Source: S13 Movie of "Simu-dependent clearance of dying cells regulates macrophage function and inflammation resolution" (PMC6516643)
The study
The authors film macrophages in living Drosophila embryos and test how dying cells, and the apoptotic cell receptor Simu, affect macrophage migration, responses to laser wounds and uptake of debris.

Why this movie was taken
It is part of the description of the wound environment in a control embryo (w;;crq-GAL4,UAS-GFP), with no mutation in simu. Fluorescent annexin V (Texas Red in the caption, Alexa Fluor 568 in the methods), which binds exposed phosphatidylserine, was injected into the vitelline space. The ventral surface was imaged before and after a laser wound to the epithelium; the related figures use stage 15 embryos. The same time-lapse plays twice: first annexin V alone (greyscale), then merged, with macrophages in green (GFP) and annexin V in purple. Printed labels run from "pre-wound" to 60 min; the methods give z-stacks every 2 min for wound movies in general. Scale bar 20 µm.

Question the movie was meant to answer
Does annexin V labelling change after a laser wound, where and when, and how are macrophages positioned relative to any labelling?

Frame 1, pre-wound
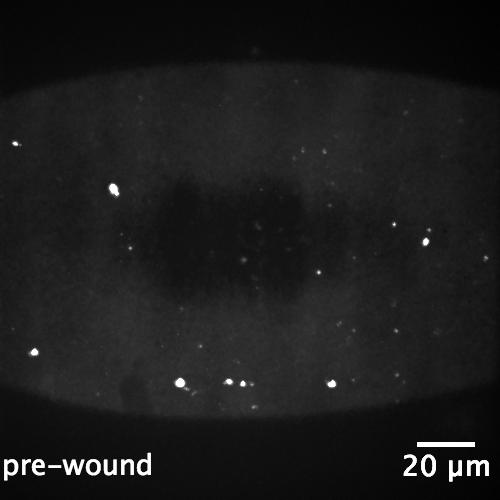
The ventral epidermis of this embryo is an intact sheet, sealing the body cavity off from the thin fluid-filled vitelline space where annexin V was injected. Living cells keep phosphatidylserine on the inner leaflet of their plasma membrane. Dying cells expose it, and ruptured cells let the probe reach it from inside, so annexin V marks both apoptotic and membrane-damaged cells without telling them apart. Beneath the epidermis, macrophages patrol the ventral side, clear apoptotic cells using receptors such as Simu, and in other work migrate to epithelial wounds within minutes. Macrophages are not displayed in this channel. The laser will now break the sheet, testing whether dying or damaged cells appear at the wound and where macrophages sit relative to them.

Before wounding, the epidermis shows no concentrated patch of phosphatidylserine exposure. The faint haze is probably unbound annexin V in the vitelline fluid, thinner over the dark midventral region, where the embryo probably presses against its envelope. That region holds only a few weak specks. The scattered bright puncta elsewhere, a few micrometres or less, could be shed apoptotic fragments or probe aggregates. An intact epithelium probably limits access to deeper corpses, so weak labelling does not mean that no cells are dying inside.

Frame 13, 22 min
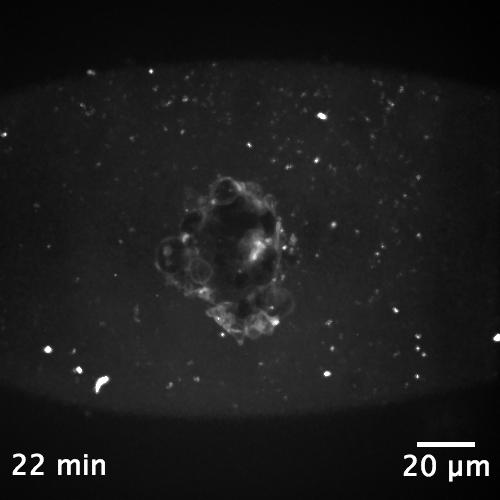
The laser wound has killed or damaged epidermal cells, and their phosphatidylserine is now reaching annexin V locally. A faint rim surrounds the wound at 2 min, then strengthens steadily and becomes ragged by 22 min, while a patch inside the wound also brightens. This build-up probably combines continuing membrane damage with slow probe binding, so it does not time when individual cells died. In other work, laser wounds in these embryos kill by necrosis, leaving a core that binds little annexin V inside a ring of labelled dying cells (PMC11392819), much like this pattern. The rim also draws in, from about 40 µm across its short axis at 4–14 min to 30 µm, as a contracting wound edge would.

Two kinds of rounded body, about 8–12 µm across, sit at the margin. Unlabelled ones appear at about 4–10 min and could be intact, probe-excluding cells such as macrophages. From about 16–22 min others show a thin annexin V outline around a dark interior, one with bright inclusions; these are probably swollen dying cells or blebs.

Labelling stays concentrated at the wound. Small distant puncta roughly triple by 12 min, perhaps as debris or probe aggregates. Macrophages are not displayed, so their contact with this debris remains untested.

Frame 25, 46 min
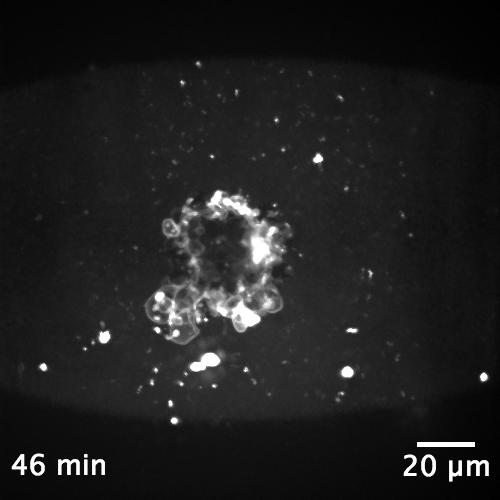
Phosphatidylserine exposure and membrane damage continue to build at the wound margin for at least 46 min after the laser hit. Annexin V turns the thin rim of 22 min into thick, bright clumps, most clearly from 34 min, while the surrounding epidermis stays unlabelled. Continued dying, membrane rupture and slow probe binding could all contribute.

The swollen bodies are mobile and keep remodelling. The outlined body with bright inclusions at 22 min can be followed along the margin to 46 min, gaining brighter inclusions as it shifts back and forth, so it is probably one damaged cell still tethered to the wound edge. Beside it, a thin-walled, pear-shaped body bulges out at 38 min, rounds up at 40 and is angular by 44. In other work, necrotic corpses at wound edges swing about in this way (PMC11392819). Without GFP displayed, some bodies could be debris-filled macrophages.

The weakly labelled centre narrows from about 24 × 37 to 20 × 25 µm, and the internal bright patch now joins the margin. This fits epidermal closure, but debris spreading inward could look the same. Large bright bodies beyond the wound shift between frames, some approaching it, so they are probably drifting in vitelline fluid rather than fixed in tissue.

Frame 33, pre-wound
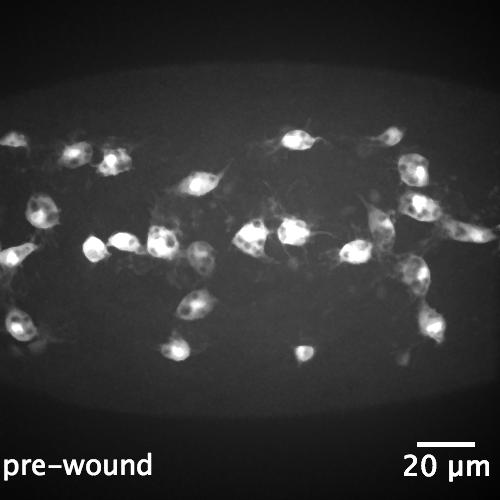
Phosphatidylserine-exposing, damaged material remains at the wound from 48 to 60 min. The margin's bodies and debris keep rearranging, including thin-walled bodies that swell and collapse on one side. The weakly labelled centre stays roughly 20 × 26 µm, so the earlier narrowing does not continue, weakening the case for closure.

The series then restarts before wounding, apparently with GFP alone. About 25 crq-GAL4-labelled macrophages are spread beneath the epidermis, with some aligned near the midline and others along either side, a familiar pattern at this stage. Many extend thin processes and contain round GFP-excluding vacuoles a few micrometres wide, probably phagosomes holding apoptotic corpses. That would support the earlier caution that weak annexin V labelling does not rule out deeper cell death.

Several macrophages already sit under or within a cell length of the future wound, so later presence there need not mean recruitment, and the laser might injure some. Their bodies, about 8–13 µm, overlap the size of the annexin V-outlined bodies; size cannot separate them.

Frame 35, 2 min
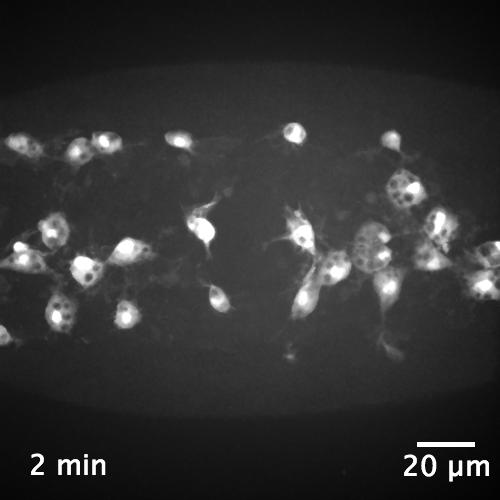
The wound has disrupted the macrophage pattern, but clear recruitment has not begun. Two GFP-labelled macrophages sat close together at the midline before wounding; by 0 min their neighbourhood holds a macrophage-free gap about 25 µm wide, probably the wound, with cells along both flanks. The laser may have killed a macrophage, bleached its GFP or pushed it aside. Many other cells have also moved across the unrecorded interval, so ordinary migration could contribute and identities near the gap are uncertain.

From 0 to 2 min the flanking macrophages remodel more than they travel. One loses a long thread reaching a neighbour and grows a branched process, while another changes from rounded and spiky to elongated, with a thin process into the gap. These are probably actin-driven protrusions sampling the area, but not all point inward.

Many cells still carry vacuoles, so these corpse-like loads predate the wound. Because the gap is now empty, macrophages entering it later would be better evidence of recruitment than presence nearby.

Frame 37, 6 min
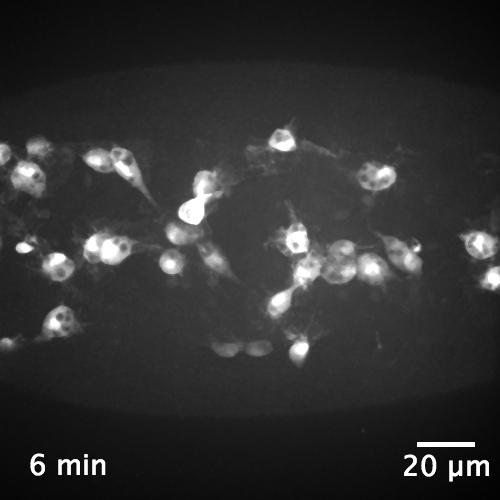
Macrophages are now being recruited to the wound. Several cells on one side of the gap close in together, mostly between 4 and 6 min. A macrophage from the lateral row and two from the midline side each appear to move roughly 10–16 µm in those 2 min, though identities are inferred. Another cell in the row sends a long process toward the wound. On the opposite flank, cells pack closer together. Three bodies brighten along the other lateral edge where only faint processes were seen, probably as cells migrate up from deeper tissue.

This inward bias from several directions fits chemotaxis better than random patrol. In other work, hydrogen peroxide from wounded epithelium helps drive it. Recruitment starts while annexin V labelling is still only a faint rim, so heavy phosphatidylserine exposure is probably not needed to begin it.

The centre remains free of macrophage bodies. Vacuoles persist, and one heavily loaded distant cell barely moves, so the response is uneven.

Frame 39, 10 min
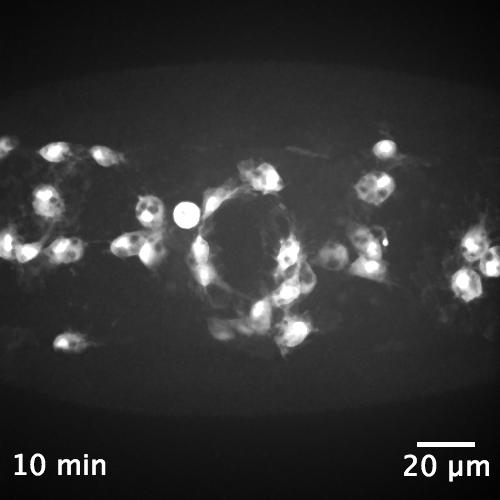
Recruited macrophages now assemble into an almost continuous ring at the wound margin. At 8 min the flanking cells flatten and send thin curved processes along the edge, and by 10 min bodies and processes surround a gap of about 26 × 36 µm. That matches the weakly labelled wound centre in the annexin V series, so the cells probably follow the damaged border while the interior offers little support.

Recruitment continues: one lateral-row macrophage that had extended a process toward the wound advances about 17 µm in 4 min, and others approach along the midline and from both lateral edges. A vacuole-filled distant cell still barely moves.

At the margin, thin GFP-positive loops enclose dark spaces several micrometres across, possibly wrapping debris. One very bright macrophage loses its protrusions and becomes a smooth sphere outside the ring. The sphere fills exactly the site of the clearest unlabelled bulge in the annexin V series at 6–10 min, so that bulge was an intact macrophage excluding the probe, not a dying cell. Because macrophages away from the wound cast no such shadow, this one has probably pushed up through the damaged margin toward the probe-filled fluid.

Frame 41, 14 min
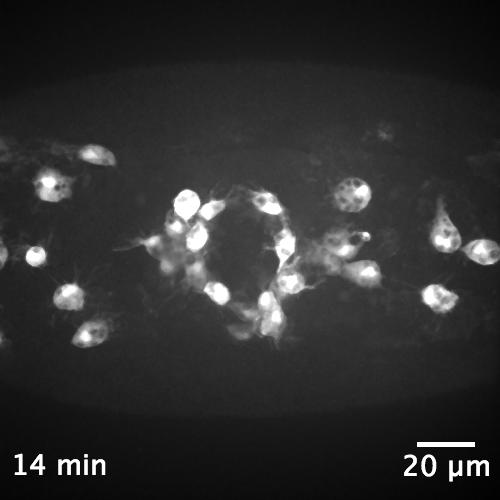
The first macrophages to arrive are settling along the wound edge, and later arrivals are collecting behind them. One moves about 9 µm to the margin, mostly by 12 min, and flattens against it. Another slides along the edge, and the long curved processes give way to more compact cells with short spikes. The interior, about 24 × 35 µm, still holds no macrophage bodies.

Recruitment now reaches farther. Three distant midline cells advance roughly 10 µm, as does a group on the opposite side, where one cell trails a thin, probably retracting tail. A heavily vacuolated macrophage, probably the earlier slow one, also moves about 8 µm, so its load does not immobilise it. Some cells elsewhere stay put or move sideways, so attraction remains uneven.

The smooth, bright sphere becomes angular, then pointed toward its neighbours, which weakens my suggestion that it had detached. One large GFP-positive loop at the margin is gone by 12 min; without annexin V displayed, debris uptake cannot be told from simple membrane retraction.

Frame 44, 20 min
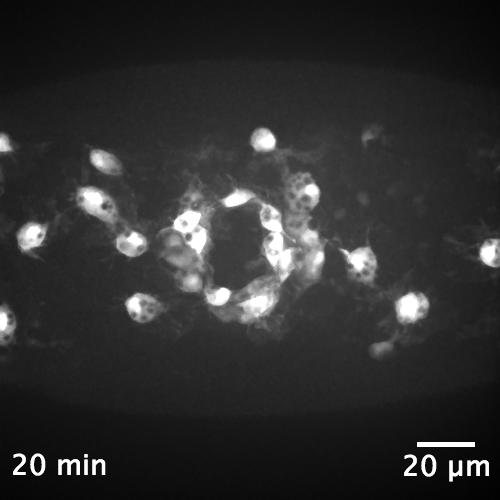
Recruitment now turns the single ring into layers, as macrophages from farther away stack up behind the cells on the wound edge. One midline cell covers roughly 28 µm, mostly by 18 min, then halts outside the ring. On the opposite side, three cells move in fits and starts. One first shifts sideways, then trails a tail before turning toward the wound, and another appears to jump about 19 µm between 18 and 20 min. The heavily vacuolated cell travels about 17 µm and joins the outer layer, so its load clearly does not prevent recruitment. A few cells still stay back.

At the edge, one macrophage slides along and others flatten. The cell-free interior shrinks from about 24 × 35 to 20 × 28 µm, through epidermal closure, macrophages crowding inward, or both. The very bright sphere now lies flat against the ring. It and its neighbour show dark vacuoles about 3 µm wide, not evident at 14 min, possibly newly engulfed debris, although saturated GFP may have hidden them.

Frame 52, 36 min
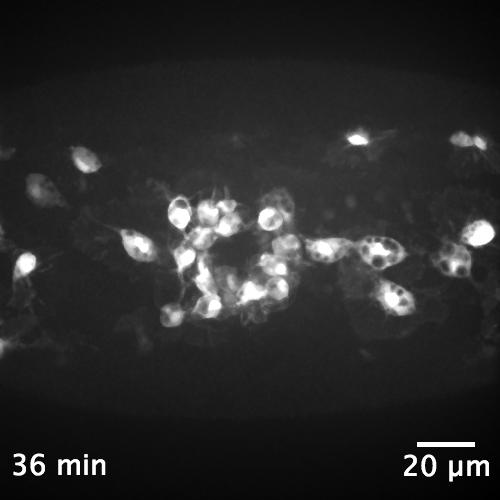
The ring changes from migration to crowding and probably clearance, as macrophages at the wound edge give up their flattened shapes. By 28–36 min most are compact and round, and several carry large vacuoles inside a thin GFP rim, including one whose dark space is about 5 µm across. Annexin V clumps thicken over the same period, so these cells are probably engulfing wound debris, although corpses eaten earlier could look the same.

The GFP-free interior shrinks from about 20 × 28 to 18 × 14 µm, and dim macrophage material enters it from one side by 34 min. The annexin V-poor centre was still about 20 × 25 µm at 46 min, which favours macrophages crowding inward or beneath the wound over epidermal closure alone.

Recruitment slows but persists. On one midline side, vacuole-laden cells line up behind the ring, one advancing about 18 µm from 26 to 36 min; opposite, another approaches by about 13 µm. A lateral cell withdraws a similar distance, so attraction is not universal.

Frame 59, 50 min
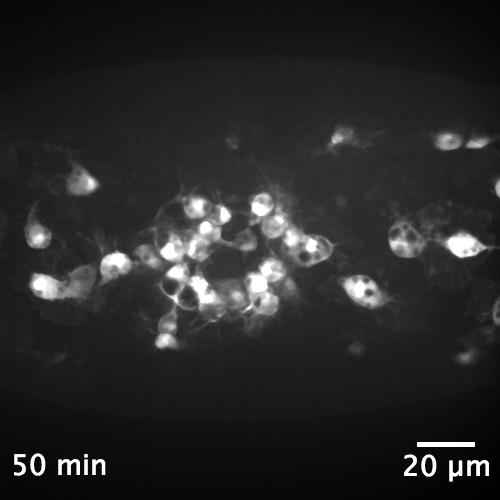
The macrophage ring is held in place while its cells keep reshaping, and recruitment becomes selective. A heavily vacuolated midline macrophage advances about 24 µm and docks at the outer layer by 46–48 min. Two loaded cells behind it move inward 10–17 µm by 40 min, then stall. A very bright cell sends a process to one of them at 40 min, then backs off by at least 10 µm before reaching toward it again at 50 min; contact repulsion, known in these macrophages (PMC4398973), may help set this spacing. Lateral cells stretch processes inward and retract them, one reaching the ring only briefly at 46 min, so the attractant is probably weakening or competing with other cues.

At the margin, a thin GFP loop enclosing a space about 12 µm wide appears at 38–40 min, where the annexin V series showed the inclusion-filled body. A macrophage is probably trying to wrap it, but the loop has opened by 42. Neighbouring cells hold 6–7 µm dark vacuoles by 50 min, perhaps large debris meals. A macrophage body also enters the interior by 48 min and bridges it, supporting crowding over closure alone.

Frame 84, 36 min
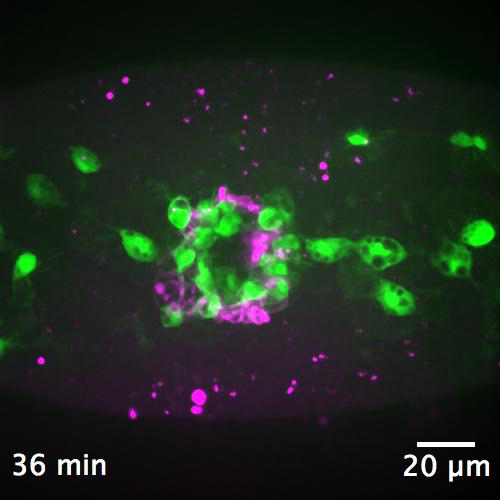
Macrophages stay crowded at the wound through 58 min, keeping their vacuoles as bodies and processes narrow the free interior. The series then restarts merged, showing both markers together. From about 8 min the macrophage ring lies just inside the annexin V rim, and the early unlabelled bulges prove to be mainly macrophages. Around 22 min thin GFP processes line some outlined bodies, and by 28–36 min, as macrophages round up, debris fills more of the spaces between them.

Most of this debris still seems uneaten: bright annexin V lies under macrophage bodies less often than random placement would predict. The inclusion-filled body is GFP-poor inside at 36 min, so it is probably a damaged cell rather than a debris-filled macrophage, as I suggested earlier. A few small specks overlap marginal macrophages from 16 to 22 min, consistent with contact or early uptake, though projection could superimpose them.

The large vacuoles, near and far, mostly lack annexin V, weakening my reading of them as fresh debris meals. Older corpses or cargo the probe never reached fit better; in other work, early envelopment by a macrophage limits annexin V labelling (PMC11392819).

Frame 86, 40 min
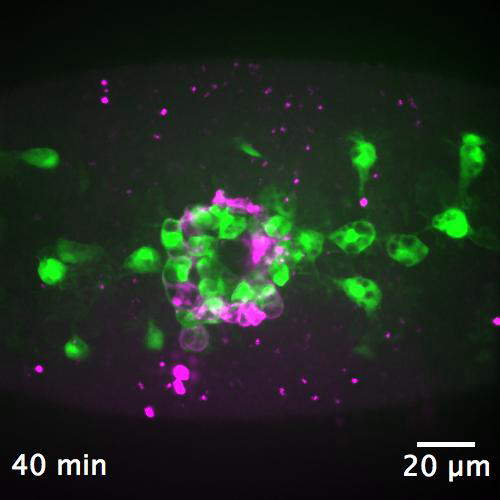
A macrophage now tries to envelop wound debris, while recruitment continues. At 38–40 min a thin GFP process curves around the inclusion-filled body, enclosing about 12 µm of annexin V-positive material that had no such border at 36. This is probably a phagocytic cup; in other work, macrophages form cups this large around dying epidermal cells (PMC7262594). The adjoining pear-shaped body has an annexin V outline and almost no GFP, then becomes rounded and lobed by 40 min, which supports a damaged-cell bleb over a macrophage. Elsewhere, pale GFP- and annexin V-positive rims could be wrapping, overlap in depth or lipid exposure by the macrophages themselves.

On one midline side, a lead cell shortens against the ring, and three vacuole-loaded cells behind it advance about 9–17 µm. Their vacuoles lack annexin V before they reach the wound, so these loads were probably corpses eaten elsewhere, or the probe cannot reach them. Opposite, one cell approaches about 9 µm while a lateral cell retreats about 15 µm, so the pull remains selective.

A lateral macrophage's lengthening process ends at an annexin V-positive particle, but that particle may lie above it in vitelline fluid; uptake is not shown.

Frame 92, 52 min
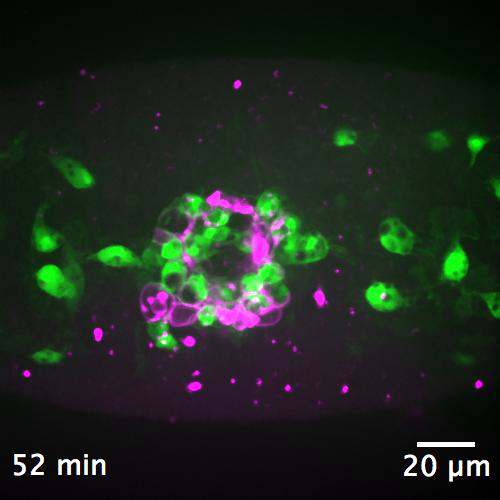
Macrophages now make closer contact with wound debris, and a few look as though they are engulfing it. The process around the inclusion-filled body has opened by 42 min, leaving a rounded, GFP-poor body about 12 µm wide that persists to 52 min, so that attempt seems to have failed. Smaller pieces fare better: from 42 min a macrophage beside the former pear-shaped body overlaps bright inclusions, and labelled specks are still over what appears to be the same cell at 52. In other work, macrophages at such wounds rarely take in whole necrotic corpses but accumulate small fragments (PMC11392819). Other marginal cells show specks or a ring-like outline by 52 min, though overlap in depth remains possible. Dark spaces cupped by GFP crescents now have pale annexin V rims, so some earlier "vacuoles" may be wrapped, damaged bodies rather than completed meals.

Another thin-walled body balloons from the opposite part of the margin from 48 min, consistent with continuing membrane damage.

Traffic runs both ways: one vacuole-loaded cell advances about 15 µm to dock, while a midline cell opposite backs off about 8 µm. The lateral macrophage retracts from its particle by 44 min, leaving it behind, so that contact was not uptake.

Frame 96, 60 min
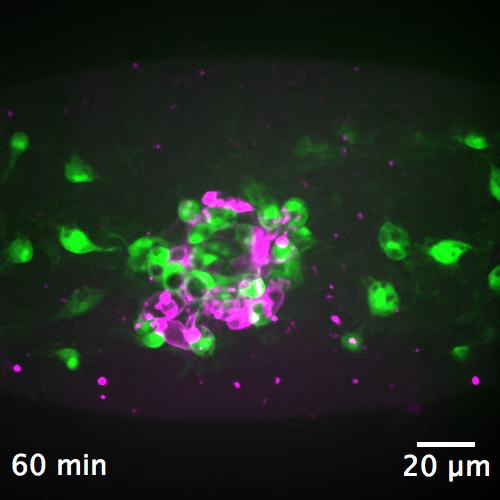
Macrophages now fill most of the wound interior, and a few make their strongest contacts yet with phosphatidylserine-exposing debris. From 56 min, GFP-positive strands cross the remaining gap, leaving little open by 60 min, again favouring crowding over closure. At 58 min one marginal macrophage cups a bright annexin V body about 6 µm wide; by 60 min it holds small specks while a clump stays at its edge, suggesting partial uptake. Opposite, a GFP rim surrounds a bright particle. Overlap in depth remains a risk: a speck over a distant vacuolated macrophage at 52 min is gone by 58.

Clearance still lags. The inclusion-filled body persists, its thin-walled neighbour stretches outward, and a large pale outline on another side disappears by 60 min, probably through rupture or collapse.

Recruitment also continues: one midline macrophage docks, and the bright cell behind it advances about 15 µm, extending a process toward the ring. Annexin V build-up remains centred on the wound.

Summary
A sealed epidermis with macrophages patrolling beneath it responds to laser damage on two overlapping timescales. Before wounding, annexin V marks only scattered puncta, and many macrophages already carry vacuoles, probably older corpses. By 0–2 min the wound shows a faint annexin V rim and a gap free of macrophages. Recruitment becomes clear at 4–6 min, probably by chemotaxis; about 5 macrophages lie within 35 µm of the wound centre at 0–4 min and about 12 by 8 min. They nearly encircle the wound by 10 min, just inside the labelled rim, and later arrivals form layers by 20 min.

Phosphatidylserine exposure or membrane rupture builds more slowly. The rim is ragged by 22 min and clumped from about 34 min, while damaged bodies balloon, shift and collapse through 60 min. The early unlabelled bulges at the margin are mainly macrophages excluding the probe. One macrophage wraps a large labelled body at 38–40 min but lets go by 42. Small specks stay with another from 42 to 52 min, and more contacts follow at 58–60 min, but much remains uneaten. The labelled rim narrows from about 39 × 48 to 30 × 44 µm by 22 min and about 26 × 36 µm by 60 min, so the wound edge probably contracts early and then slows. Late filling of the interior is better explained by crowding macrophages. The epidermis is unlabelled, so closure is not confirmed.

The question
The movie answers this clearly for where and when, and partly for macrophage contact. Annexin V labelling rises locally at the wound: absent as a patch pre-wound, a faint rim at 2 min, stronger at 22 min, thick clumps by 46 min and still present at 60 min. Small distant puncta rise about threefold by 12 min and then decline, without the wound's sustained build-up. Macrophages converge on the same margin from 4–6 min, and merged frames show them bordering and interspersed with the debris. Bright label lies under macrophage bodies less often than random placement predicts, so the two mostly sit side by side. Likely uptake is limited to a few cells, mainly from 42 min, and projection through depth could mimic it. Annexin V alone cannot separate apoptosis from rupture, although other work finds laser wounds in these embryos necrotic (PMC11392819). One embryo without an unwounded time control cannot establish generality.

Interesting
1. Macrophages are recruited before annexin V labelling becomes strong. An earlier signal, such as hydrogen peroxide, which peaks about 3 min after wounding in other work (PMC3629559), may start recruitment. I am fairly sure of the order, but slow probe binding could exaggerate the delay. Test with a genetically encoded phosphatidylserine sensor, and by blocking Duox.

2. Large labelled bodies persist beside macrophages, and one is wrapped at 38–40 min and then released, while smaller specks appear to be kept. This fits frustrated phagocytosis of necrotic cells described in other work (PMC11392819). The transient wrapping is clear; its cause is a guess, and debris on the vitelline side of the wound may simply be out of reach. Test with depth-resolved imaging, labelled epidermal membranes and a pH-sensitive debris marker.

3. Heavily vacuolated macrophages still reach the wound, one moving about 17 µm between 14 and 20 min, while others stall or retreat. Load alone therefore does not prevent recruitment, though it could slow it. I am moderately sure, since identities were inferred between frames. Test by photoconverting single macrophages and relating speed to measured phagosome volume and distance from the wound.

